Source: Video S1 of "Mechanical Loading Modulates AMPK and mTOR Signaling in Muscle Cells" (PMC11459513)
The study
The authors stretch rat L6 myoblasts, grown on flexible membranes, with a vacuum-driven FlexCell system (static equibiaxial loading of 2%, 5% or 10%) and examine proteins, signalling, energy status and mitochondria.

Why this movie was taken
It is part of the work on cell shape and mitochondrial membrane potential after loading. Cells received 1 h of 10% static loading with 20 nM TMRM (a fluorescent dye reporting mitochondrial membrane potential) present. The membrane was then cut out, moved to a 6-well plate and imaged in an Incucyte S3 every 1 h for 6 h. Single greyscale panel showing cell morphology; no unloaded control is shown. The printed clock runs from 0 h to 6 h, apparently counted from the start of imaging after loading. Printed scale bar 100 µm.

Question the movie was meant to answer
What does the morphology of the muscle cells look like after a 1 h static load, and does it change over the following hours?

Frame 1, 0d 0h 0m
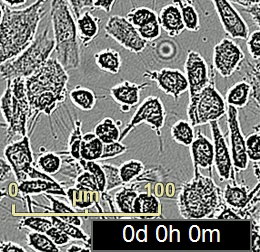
L6 myoblasts are rat muscle precursors that normally lie flat and spindle-shaped on their substrate. Integrin adhesions hold them down, and actomyosin bundles pull against those anchors, so shape reflects the balance between adhesion and contractile tension. Equibiaxial stretch strains the membrane, the adhesions and the cytoskeleton together, and bearing that load costs ATP, hence the study's interest in mitochondria. The movie asks what shape the cells have after 1 h at 10% strain and whether it changes over the next 6 h without load.

At the start of imaging, many myoblasts are contracted and only partly attached. Compact, rounded cells, about 15 µm across, sit among a minority that remain broadly spread or elongated. Fine straight strands fan out from the edge of one retracting cell across bare membrane; these are probably retraction fibres, left where adhesions held while the cell body pulled in. Small knobs on several rounded cells look like blebs, which would fit high cortical tension or early injury. Some rounded cells could be in mitosis, but there are too many for that to explain them all. Stretch is a plausible cause, yet cutting out and moving the membrane could also make cells round up, and no unloaded control is shown.

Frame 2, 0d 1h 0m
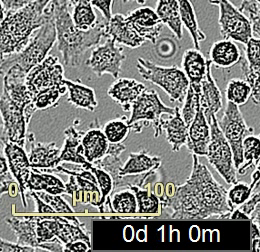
The myoblasts are re-adhering and spreading, so much of the contraction seen at the start was reversible. Within an hour, several compact cells in the middle of the field have flattened into broad or polygonal shapes with spiky, irregular margins. The large granular cell at lower right has thinned into a wide sheet, and bare membrane in the tracked area has fallen from about 26% to 20%. This was probably driven by Rac- and Arp2/3-dependent actin protrusion, new integrin adhesions and falling RhoA-driven cortical tension. All of that uses ATP, so these cells evidently kept enough energy to rebuild their shape.

Most blebs on the cells that spread are gone, which weakens the early-injury reading in favour of transient cortical tension.

Recovery is uneven. The cell at left that trailed the retraction fibres has lost them and drawn in further, its body now compact and fringed with knobs, so contraction still outruns adhesion there. Some cells stay round, and a previously flatter cell at upper right now appears as a smooth sphere, perhaps entering mitosis. Recovery could follow release from stretch or from the transfer itself.

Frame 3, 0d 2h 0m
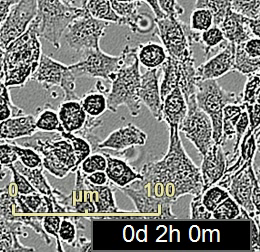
Spreading continues, and the myoblasts are now linking into a sheet. After allowing for a shift of the field, a knobbly compact cell near the centre has flattened and joined its neighbours through thin bridges. The free edges around the remaining gaps are smooth, concave arcs, as expected where contractile actin cables pull between adhesion points. This suggests that tension is again carried through anchored, spread cells, and blebbing has declined further.

Some rounding now looks like cell division. The smooth sphere noted at upper right is replaced by two smaller round cells side by side, which supports the mitosis reading, though hourly frames miss the cleavage. At lower centre, one of two adjoining large round cells is likewise replaced by two small ones, probably another division, while its neighbour has become angular. A spread, tailed cell in the upper middle has become a new sphere, probably entering mitosis, and a doublet beside the clock may be recent daughters. Cycling would imply that these cells retain energy and checkpoint competence.

Recovery remains uneven: the retracting cells at left form a folded mass with a sharp edge, two adjoining cells stay round, and a spiky neighbour has become compact beside them, so lasting injury or weak adhesion in some cells is still possible.

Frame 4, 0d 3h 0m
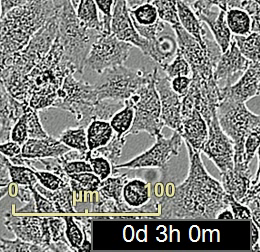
The myoblasts continue to re-anchor, and bare membrane has fallen to about 8% of the tracked area. The contracted, folded cells at left have spread into thin granular sheets, leaving only a small dark cluster, perhaps debris or a dying remnant. Lamellae have narrowed or filled several gaps, probably by actin protrusion, and the lone cell in the central gap has stretched out and reached its neighbours. After allowing for the shifted field, the two adjoining cells that had stayed round have grown tapered tails, and the compact cell beside them has become angular. Their adhesion is therefore changing, but the bodies of the pair keep the same footprint, about 19 and 15 µm across, so they have not spread.

Cycling also looks more convincing. The upper-middle sphere has been replaced by a touching pair, one partly flattened and one small and round, consistent with division. The upper-right daughters have apparently flattened. The angular, compact cell at lower centre is now a sphere, so its compaction was probably mitotic rounding, although detachment remains possible.

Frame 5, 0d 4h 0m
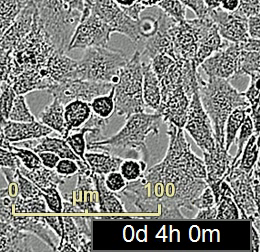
The population is both re-spreading and dividing, and one division is now well supported. After allowing for the shifted field, the sphere at lower centre has been replaced by two smaller, adjacent round cells, so its rounding was mitotic rather than detachment. To their left, two small compact cells lie where one folded, granular cell appeared to be, possibly another division, although the scale label partly hid that cell. The small round sister in the upper-middle pair has flattened, as expected when a daughter lowers its cortical tension and rebuilds adhesions after division. Completing these steps implies working spindle, actomyosin and ATP supply in those cells.

The lone cell in the central gap has broadened into a lamella, leaving fine strands at its tapered end, probably retraction fibres. The compact cell near the slow pair has become triangular, with thin processes. The dark granules at left are still there but more scattered, so debris or a dying remnant remains possible.

The slow pair stays compact: the smaller cell is rounder again and both are tethered by thin tails. They may be entering mitosis, or their adhesion may be failing to mature.

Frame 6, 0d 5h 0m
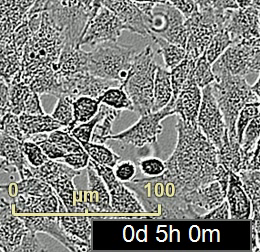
The slow pair of myoblasts is changing outline without spreading. Allowing for the shifted field, one is now angular and the other has stretched into a tapered body linked to its neighbours, yet their bodies still cover about the same area of membrane as two hours earlier. Neither has divided or detached, which argues against imminent mitosis and progressive loss of adhesion. An unstable balance between cortical contractility and weak adhesions probably holds them compact. The triangular cell beside them has broadened.

The lower-centre daughters have moved apart, from about 13 to 19 µm between centres, and one is now oval. Neither has flattened, so they have separated before re-anchoring fully, possibly helped by neighbours pulling on them. The compact doublet to their left has spread into a closely packed group.

The gap at left has roughly halved as neighbours extend over the membrane, but the gaps beside the lone central cell have not narrowed. Most cells now hold a spread, connected shape, and change elsewhere is slower than in the first hours.

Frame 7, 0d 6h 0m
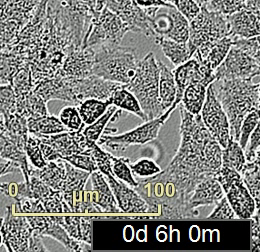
The myoblasts end the series still remodelling, with re-spreading and fresh contraction side by side. The lower-centre daughters are re-anchoring: one has apparently flattened into a spindle and the other has grown pointed ends, about 15 µm apart, as expected when adhesions rebuild after mitosis.

Elsewhere tension is winning locally. The lone cell in the central gap has drawn its broad lamella into a narrow body with a long tail, and short, knob-tipped strands at a neighbour's edge are probably retraction fibres. Two flat cells to the upper right have become compact, and another has rounded beside the slow pair; mitotic entry or contraction could explain these. One of the slow pair has a longer taper, while the other remains compact.

Gap closure has stalled: the upper gap and the one beside the narrowed central cell have each widened by about a third or more, and bare membrane stays near 5% of the tracked area. Overall, most cells recovered a spread shape within 6 h, but without an unloaded control neither the initial rounding nor this late contraction can be assigned to stretch.

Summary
L6 myoblasts set their shape by balancing actomyosin contraction against integrin adhesion, and both remodelling and division draw on ATP. At 0 h many cells were compact and blebbed, and one had probable retraction fibres fanning from its edge, so contraction had outrun adhesion. Between 0 and 3 h most cells flattened and joined neighbours, probably through actin protrusion and new adhesions, and bare membrane in the tracked area fell from about 26% to 8%. Smooth concave edges around the remaining gaps suggest that tension was again carried through anchored cells. The cell with the fibres first contracted further, and its region spread only by 3 h. Some rounding was mitotic: spheres at upper right, upper middle and lower centre were each replaced by two smaller cells, by 2, 3 and 4 h respectively, and later re-flattened or tapered. Recovery was not uniform. Two adjoining cells changed outline but stayed compact throughout. By 6 h the lone cell in the central gap had narrowed, a few flat cells had become compact and gap closure had stalled near 5% bare membrane, while most of the population stayed spread.

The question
The movie answers this partly. It shows what the cells look like after loading: at 0 h many are rounded or retracted among spread and elongated cells. It also shows clear change, since most are flat and connected by 2–3 h and remain so at 5–6 h, with local contraction at the end. Lasting widespread rounding or loss of cells is not evident in this field. The movie cannot show that stretch caused the initial shape, because there is no unloaded control or pre-load image, and cutting, handling or cooling the membrane could also round cells. The paper's other two recordings show this same field, as TMRM alone and overlaid, so they supply no control. One small, shifting field sampled hourly limits cell tracking. Morphology does not report membrane potential, and the fading TMRM signal in the companion recording could partly reflect cell flattening, dye loss or bleaching.

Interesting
1. At least three cells rounded and were replaced by pairs between 1 and 4 h. In dense epithelial sheets, stretch triggers a burst of mitoses within about 1 h by releasing cells held in G2, through loss of Wee1 (PMC7617330), and Piezo1 also promotes stretch-induced mitosis (PMC10530101). L6 myoblasts proliferate more after 6 h of 15% cyclic stretch and less after 20% (PMC6032393). Here the divisions may be ordinary cycling. I am confident of division and unsure of any stretch effect. Compare mitotic counts in loaded and sham-handled cells using a FUCCI reporter, with and without Piezo1 knockdown.

2. The two slow neighbours kept nearly the same footprint for hours while gaining and losing tails. This could reflect high RhoA activity or weak adhesions. The failure to spread is clear but the mechanism is a guess. Image paxillin and a RhoA sensor every few minutes, and add a low-dose ROCK inhibitor.

3. Recovery took hours. In bladder smooth muscle a brief 10% stretch halves F-actin, which returns within 5 min (PMC2917357), so slow re-spreading here probably reflects rebuilding of adhesions or recovery from handling rather than that quick actin response. I have low confidence in this, since 1 h of static load is a different stimulus. Image traction and F-actin from the moment of release, with sham-handled controls, and continue past 6 h to follow the late compaction.

